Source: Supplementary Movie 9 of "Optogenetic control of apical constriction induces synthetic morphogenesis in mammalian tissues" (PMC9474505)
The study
The authors split Shroom3, a regulator of apical constriction, into two halves designed to bind each other under blue light (iLID-SspB pair), and test what illumination does in MDCK cell sheets and in mouse and human neural organoids.

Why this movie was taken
It tests the tool in a polarized neuroepithelium. The sample is a live optic vesicle organoid made from mouse embryonic stem cells stably expressing both halves; the experiments used days 4-8 of differentiation (exact day of this movie not stated). The inner surface of these organoids is apical. A selected area is stimulated with a 488 nm laser on a confocal microscope; white rectangles mark it. GFP-NShroom3-iLID reports the N-terminal half, SspB-mCherry-CShroom3 (red) the C-terminal half. The movie opens with a title card. Panels are side by side: middle red, right apparently transmitted light; the left is black in the last frame and is probably the GFP channel, perhaps shown only during 488 nm illumination (unsure). A clock in minutes is printed, reading 85 min at the end. No scale bar is seen in the frames checked.

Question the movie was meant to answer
Does local blue light change the distribution of the red signal or the shape of the epithelial layer, and if so where and when?

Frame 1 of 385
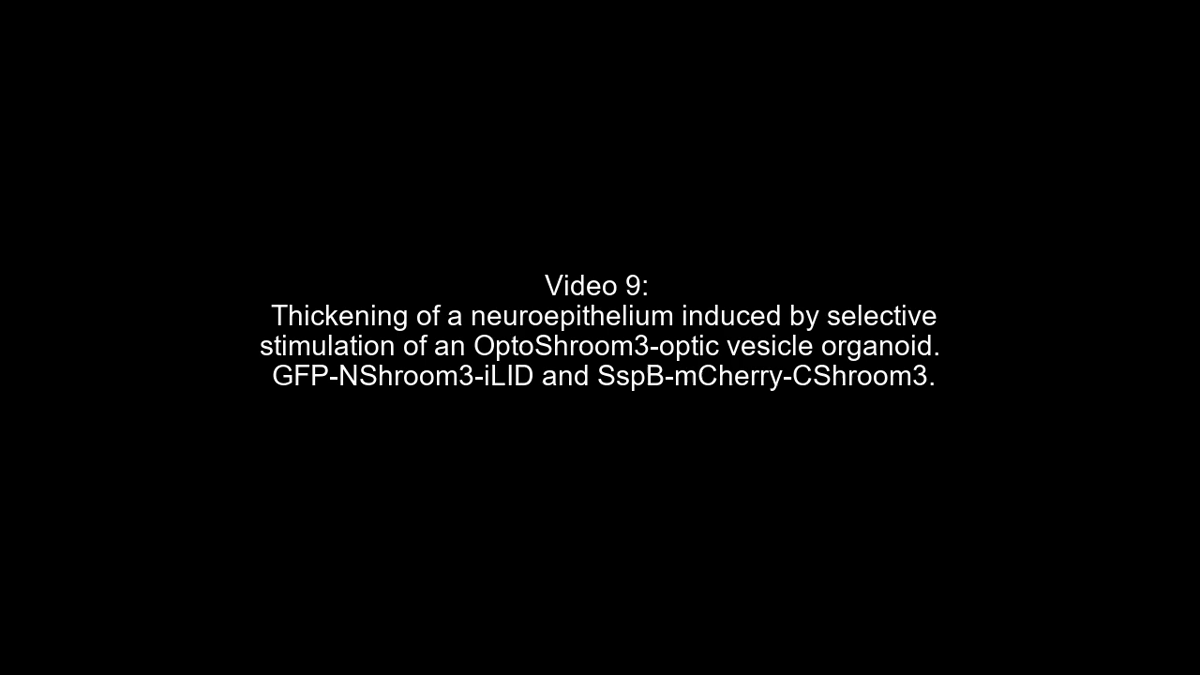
The system is an optic vesicle organoid, a hollow ball of mouse neuroepithelium whose elongated, tightly joined cells point their apical ends inward, toward the lumen. Each apical end is ringed by junctions carrying an actomyosin belt. In neural tube and lens, Shroom3 is known to bind actin at these junctions through its N-terminal part and to recruit Rho kinase (ROCK) through its C-terminal part; ROCK then activates myosin II, and the belt tightens. A cell that narrows its apex while keeping its volume must widen basally, lengthen, or both, so the sheet can bend or thicken.

Here the two jobs are separated. GFP-NShroom3-iLID should sit on apical actin, while SspB-mCherry-CShroom3 should remain largely cytosolic in the dark. Blue light opens iLID so that SspB binds, which should bring the ROCK-recruiting half to the apex within seconds to minutes, and iLID relaxes again in darkness. The test is whether mCherry gathers at the lumen-facing surface only in illuminated cells, and whether the layer there changes shape, more slowly, as tension builds.

No cells are visible yet: this frame is a title card. It announces thickening, which is the authors' conclusion, so the tissue's starting state remains to be seen.

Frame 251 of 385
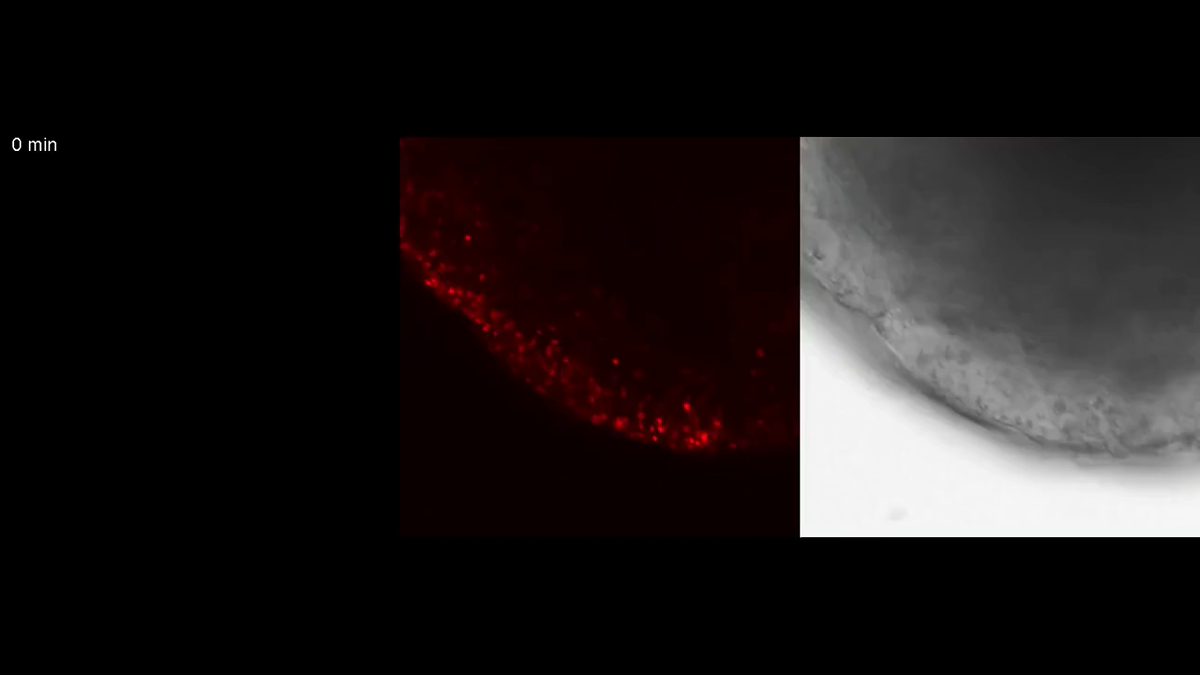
The neuroepithelium is at its starting state (0 min), with the two Shroom3 halves presumably still apart. The GFP panel is black and no stimulation rectangle is drawn, as expected if no 488 nm light has yet reached iLID. CShroom3-mCherry forms no continuous line facing the lumen, so the ROCK-recruiting half is not visibly concentrated apically. Its signal is instead mostly scattered puncta, densest toward the outer, basal side, over a faint haze. That corrects my expectation of a largely cytosolic, even signal. The puncta may be lysosomes, where mCherry resists degradation, or aggregates; they need not be protein able to bind iLID. Loss of light through the thick tissue could also dim the inner side.

In transmitted light, the cells form a pale band beneath a mostly smooth, convex basal surface, with a small notch at one side. Its inner boundary blurs into the dark interior, so thickness will be hard to judge there. This is the baseline for both recruitment and shape.

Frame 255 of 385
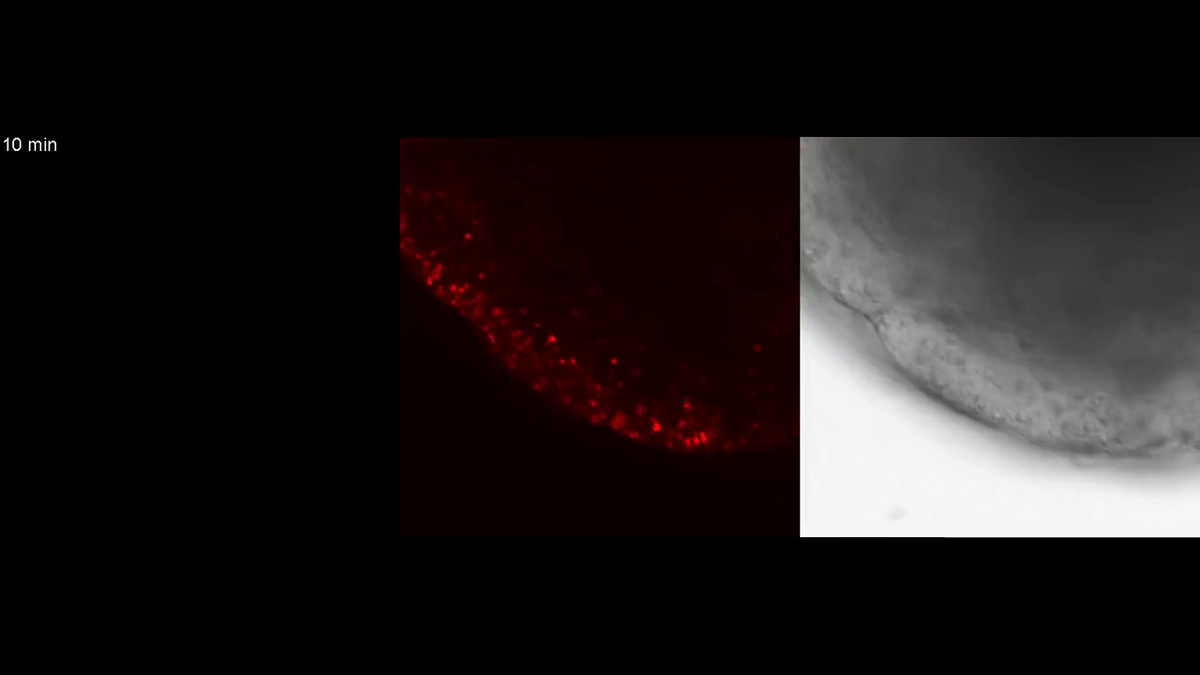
The neuroepithelium is still in its unstimulated state at 10 min: the GFP panel stays black, no stimulation rectangle has appeared, and CShroom3-mCherry has not gathered into a line facing the lumen. With iLID presumably still closed, the ROCK-recruiting half has no light-made binding site at the apex, so this interval serves as a dark control.

Many mCherry puncta shift or change brightness between time points, while a few isolated ones keep their place. Bodies that last for minutes fit vesicles or aggregates better than freely diffusing protein, though cell movement or slight focus change could produce the same reshuffling.

The cell band keeps roughly the same thickness, but the notch in its basal surface looks sharper and the tissue beside it rounder. If real, this is probably spontaneous remodelling at a fold, since there is no sign of stimulation; a small focal shift is also possible. Later shape changes must exceed this background to count as a response to light.

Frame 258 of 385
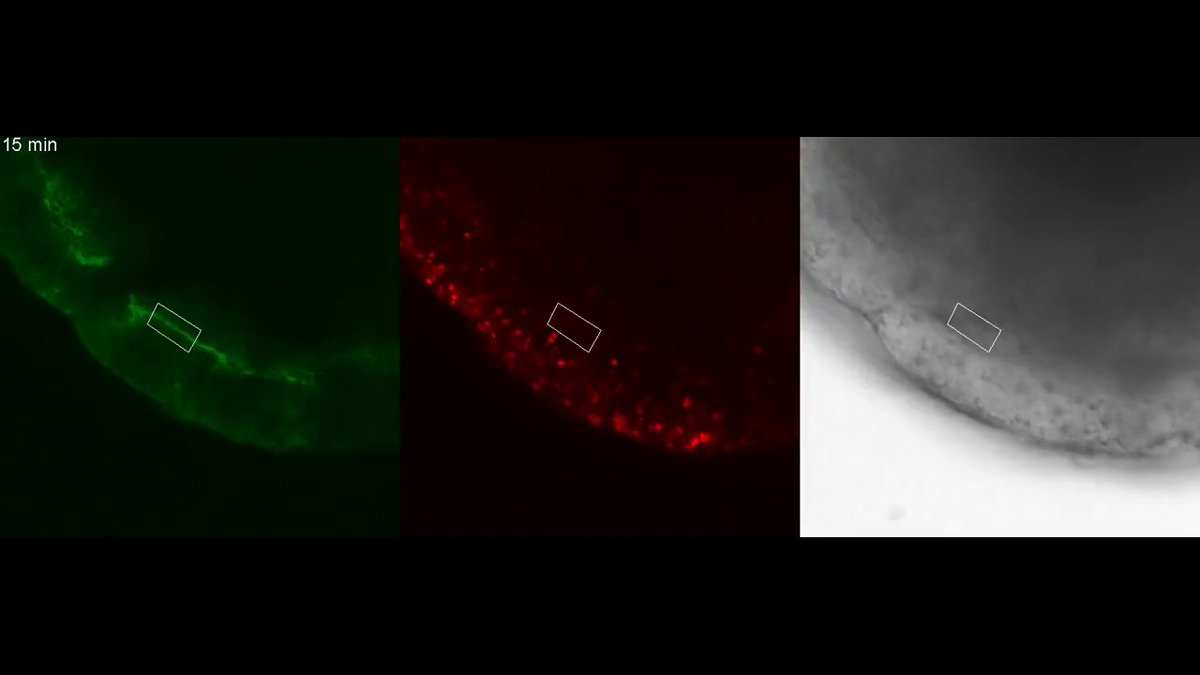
The neuroepithelium now receives its first visible stimulation, and GFP-NShroom3-iLID reveals where the apical surface lies. The N-terminal half forms a thin, bright line along the lumen-facing side of the cell band, with much weaker signal at the basal edge, as expected if it binds the dense apical actin. Its sudden appearance means only that 488 nm light is now exciting GFP, not that the protein has just moved there. Near the basal notch the line breaks, and beyond it becomes a meshwork, probably apical junctions cut obliquely where the sheet folds.

The stimulated rectangle straddles the apical line, so iLID there should be opening. CShroom3-mCherry has not visibly joined it: the puncta still lie mostly basal to the line, and the layer keeps its shape. Recruitment may be just beginning or too faint to see. GFP is visible across the field, so cells outside the rectangle also received some blue light and are not strictly dark controls.

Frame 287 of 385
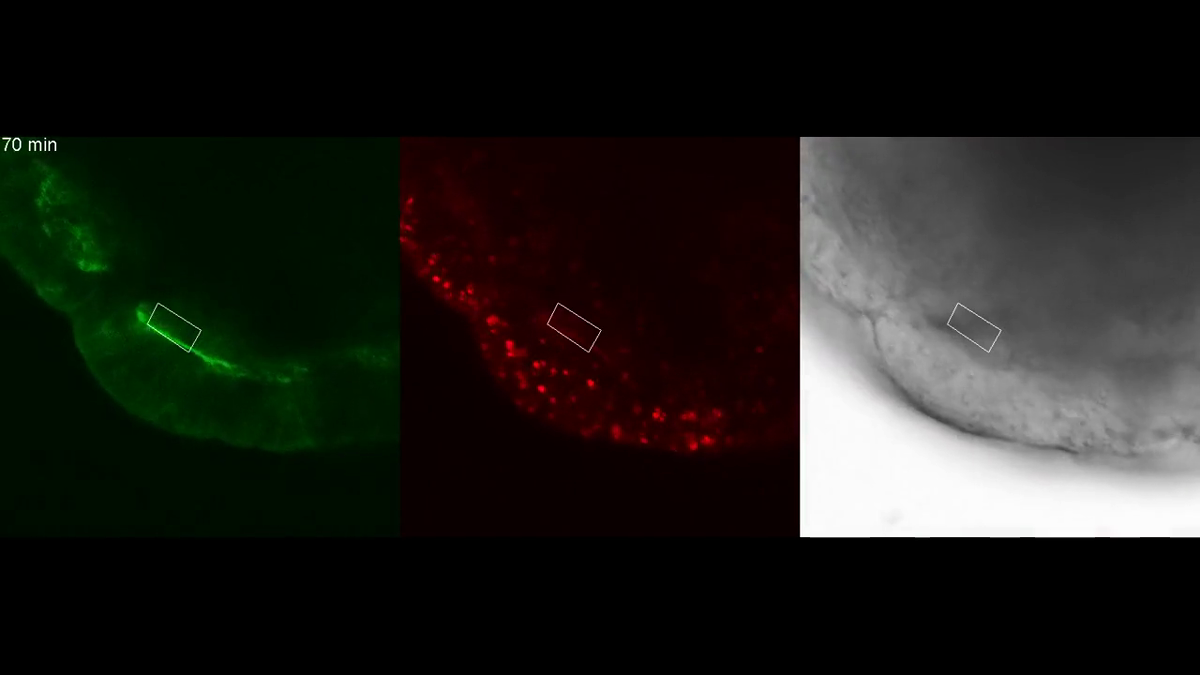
The neuroepithelium bends outward and thickens while the ROCK-recruiting half gathers at the stimulated apex. By 20 min CShroom3-mCherry forms a faint line along the apical surface that GFP-NShroom3 marks. By 30 min that line is about twice as bright as the nearby lumen, and it continues past the rectangle on the side away from the notch. GFP was already bright at 15 min with no such line, so bleed-through is unlikely. Recruitment is therefore visible during light, and wider than the target.

The basal surface is moving by 20 min, makes about half its excursion by 25 and about 70% by 30, then creeps to 70 min. It moves farthest beneath the rectangle and less toward the notch and farther along. The apical line also shifts outward, about half as far, so part of the bulge is bending of the sheet. The layer itself thickens by about 15%.

GFP-NShroom3 brightens along the line, perhaps because contracting apices concentrate actin. Probably ROCK-driven tension narrows apices and cells lengthen, but cell outlines are not resolved. Most puncta stay deeper in the layer, carried with the moving tissue.

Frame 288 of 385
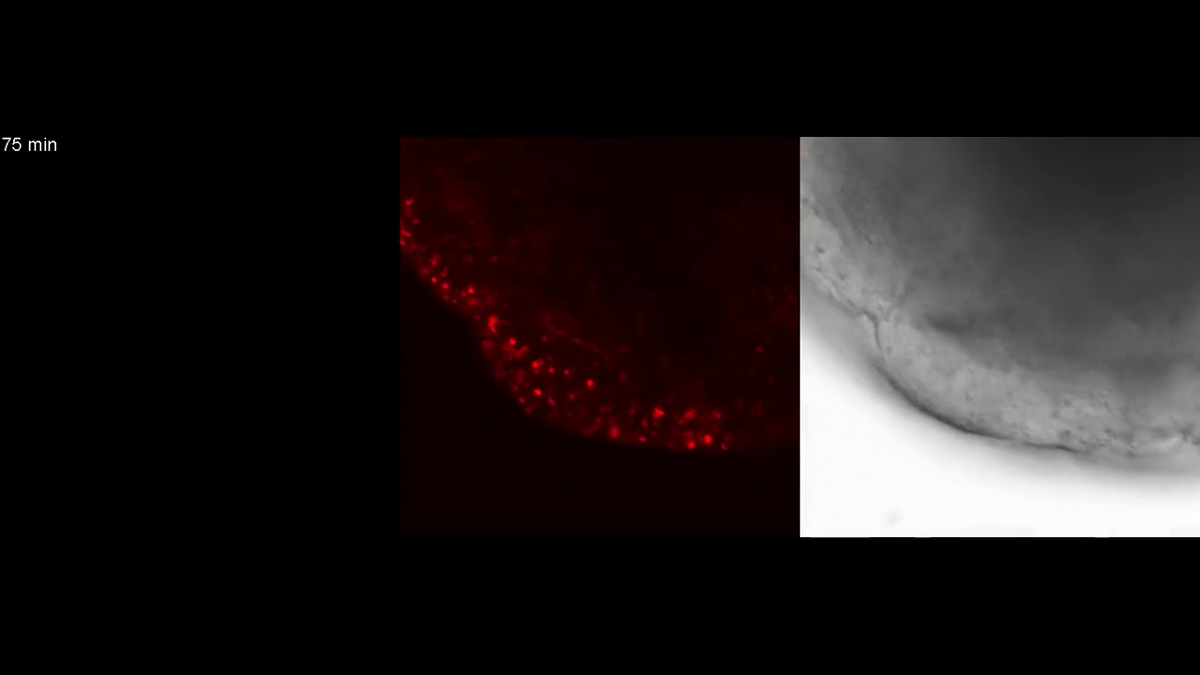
The neuroepithelium is seen for the first time without 488 nm imaging, and its CShroom3-mCherry line is still intact. The GFP panel is black and the rectangle is gone, which does not mean NShroom3 has left the apex. The mCherry line runs along the surface GFP-NShroom3 had marked and is about as bright as at 70 min; losing the outline only makes it easier to see. With blue light off, GFP bleed-through cannot explain it, so recruitment is well supported. Most puncta remain deeper in the layer, outside the recruited pool.

The exact moment the light stopped is not shown. In MDCK cells of the same study, a pause of less than a minute already lowered recruitment, so an undiminished line suggests that stimulation ended only shortly before this frame. Slower release in this tissue, or anchoring by ROCK or neighbouring Shroom3, would look the same.

The tissue stays thick, with bulge and notch essentially unchanged. That cannot yet show that tension outlasts the light.

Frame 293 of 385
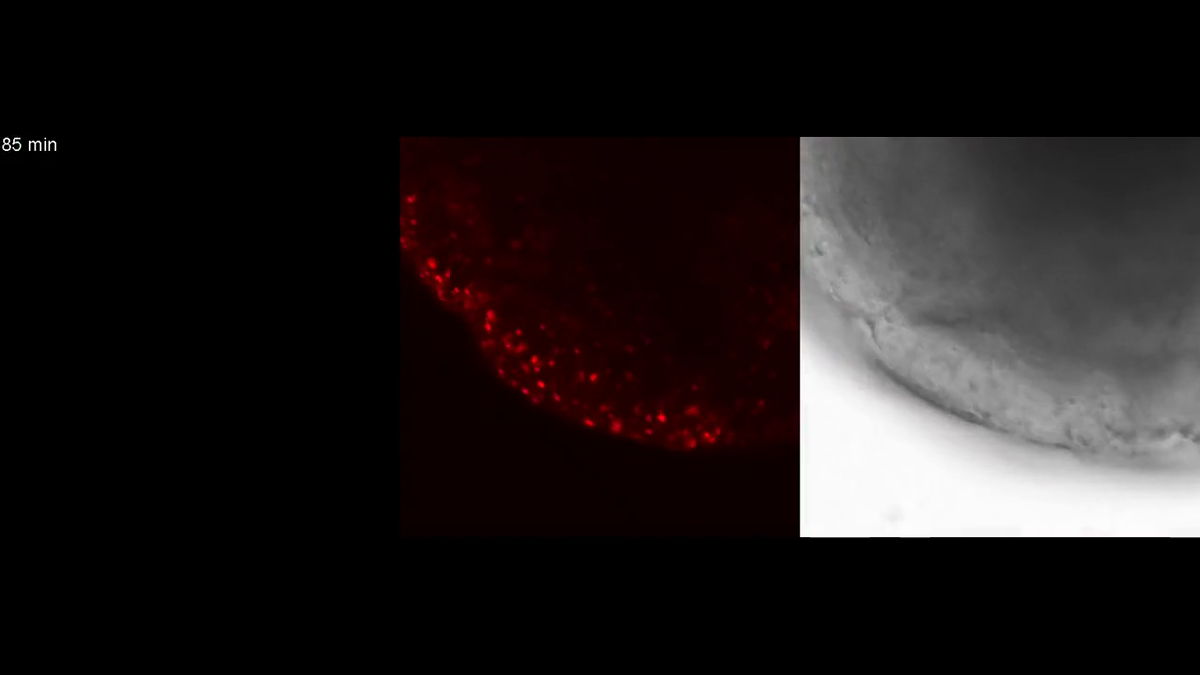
The neuroepithelium relaxes in the dark. The CShroom3-mCherry line is lost by 80 min, and where it had run past the rectangle the signal returns to about its pre-light level, as expected if iLID has closed and released the ROCK-recruiting half. Over the same interval the basal bulge retreats toward the lumen, about equally from 75 to 80 and from 80 to 85 min, and the cleft at the notch shortens. The lumen-facing boundary under the stimulated site also shifts back toward the lumen, apparently less than the basal edge. The sheet therefore unbends as well as thins, and how much is thinning is unclear without GFP to mark the apex.

Probably myosin is dephosphorylated once local ROCK activity falls, letting the apices widen and the cells shorten. Reversal after the light stops makes spontaneous folding a weaker explanation. The broader, softer basal edge leaves room for a focal shift, which could exaggerate the recovery. Puncta remain abundant, which again suggests they are not the light-recruited pool.

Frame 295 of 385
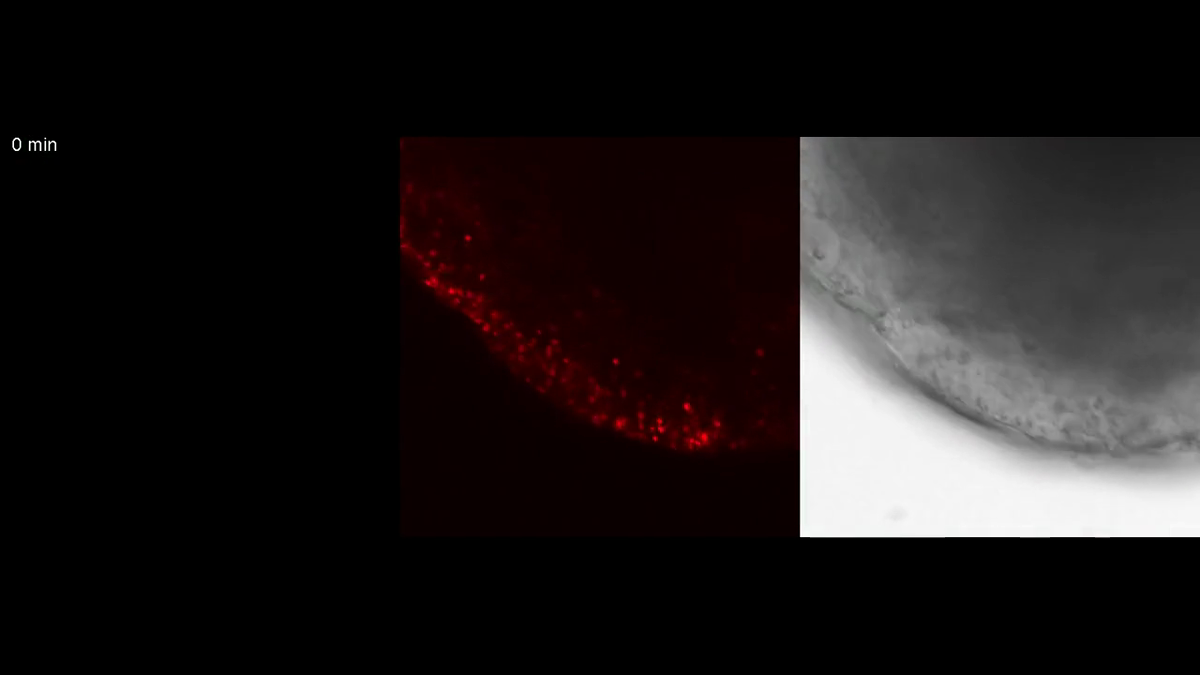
The neuroepithelium is shown in its pre-stimulation state again, because the clock returns to 0 min; this is a replay of the same recording. The jump from 85 min is therefore not a biological response, but it lets the recovered layer be compared directly with its start.

Recovery is only partial. At 85 min the basal surface from the notch to beneath the stimulated cells still lies outside its starting contour by roughly a quarter to a half of its greatest excursion, and the notch is a distinct cleft where at 0 min the surface is nearly smooth. Some myosin tension may have persisted, the cells may have needed longer to shorten, or the cleft may reflect folding already under way before illumination.

CShroom3-mCherry also differs: on the stimulated side, fine crowded puncta at 0 min against larger, brighter ones spread deeper at 85 min. The average mCherry signal there is no lower at 85 min, which argues against bleaching as the cause and leaves vesicle fusion, aggregation or a focal shift. Neither state shows an apical mCherry line, consistent with the two halves being apart in the dark.

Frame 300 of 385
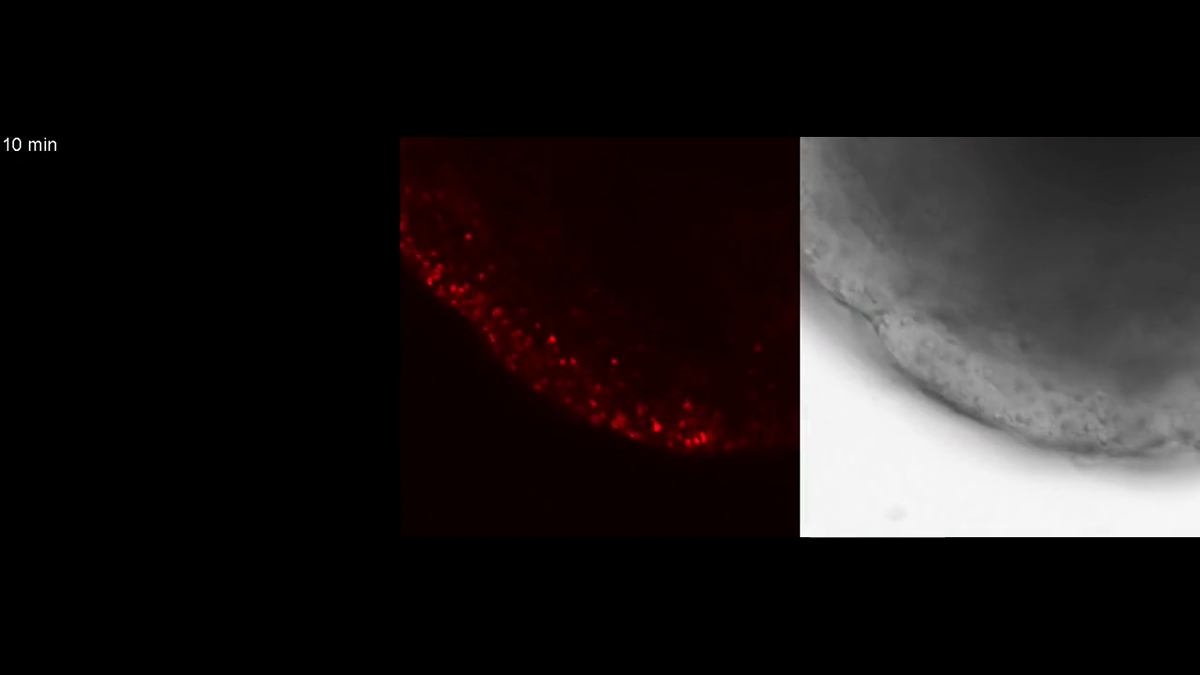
The neuroepithelium repeats its dark interval from 0 to 10 min, supporting the replay reading: no GFP signal or stimulation rectangle appears, and CShroom3-mCherry still forms no apical line. This is therefore not a second, independent trial.

The replay does show that the basal fold is already remodelling before visible stimulation. The notch sharpens progressively through 5 and 10 min, and the basal surface beside it rounds slightly outward, while the layer farther along changes little. Spontaneous tension at the fold could do this, as could residual dark binding of the Shroom3 halves or a slow focal drift.

My last note measured recovery against 0 min; 10 min is the fairer baseline, so some of the cleft remaining at 85 min need not be leftover light-induced contraction. Likewise, some mCherry puncta already look brighter and more separate by 10 min, so their later coarsening may be partly independent of stimulation, perhaps through vesicle movement or fusion.

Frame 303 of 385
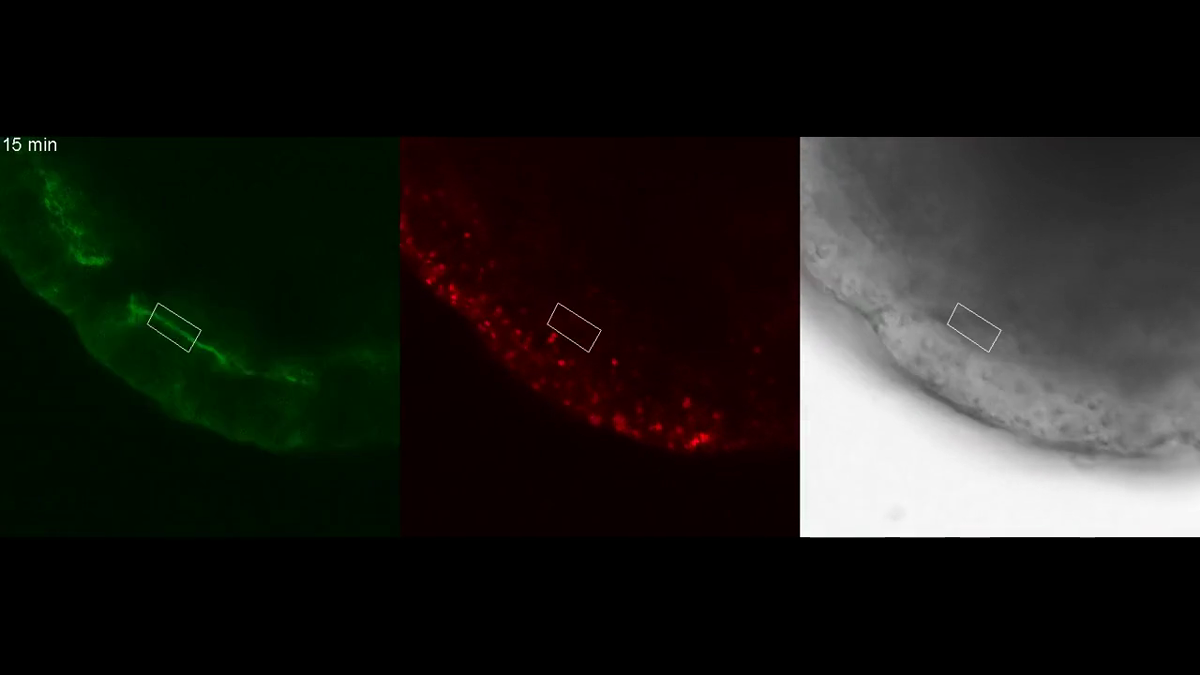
The neuroepithelium again reaches its first visible stimulation at 15 min, matching the first pass and so adding no independent trial. GFP-NShroom3 marks the apical surface as before, and the layer's thickness and basal contour are almost unchanged from 10 min, apart from slight further rounding next to the notch. The main bulging seen in the first pass therefore starts after this point, as expected if the two halves must first pair and tension must build.

The apical line breaks opposite the basal notch, and the rectangle lies to one side of that break, so the stimulated cells are near an existing fold but not at it. In the first pass the bulge was largest beneath the rectangle and smaller toward the notch, which points to the stimulated apex rather than the fold as the main driver.

CShroom3-mCherry still forms no clear line where GFP-NShroom3 crosses the middle of the rectangle, away from its outline, so masking does not explain the absence. Its bright puncta have no GFP counterparts, so they probably hold little NShroom3. That fits lysosomes or aggregates of the C-terminal half rather than paired halves, though acidic vesicles would also quench GFP.

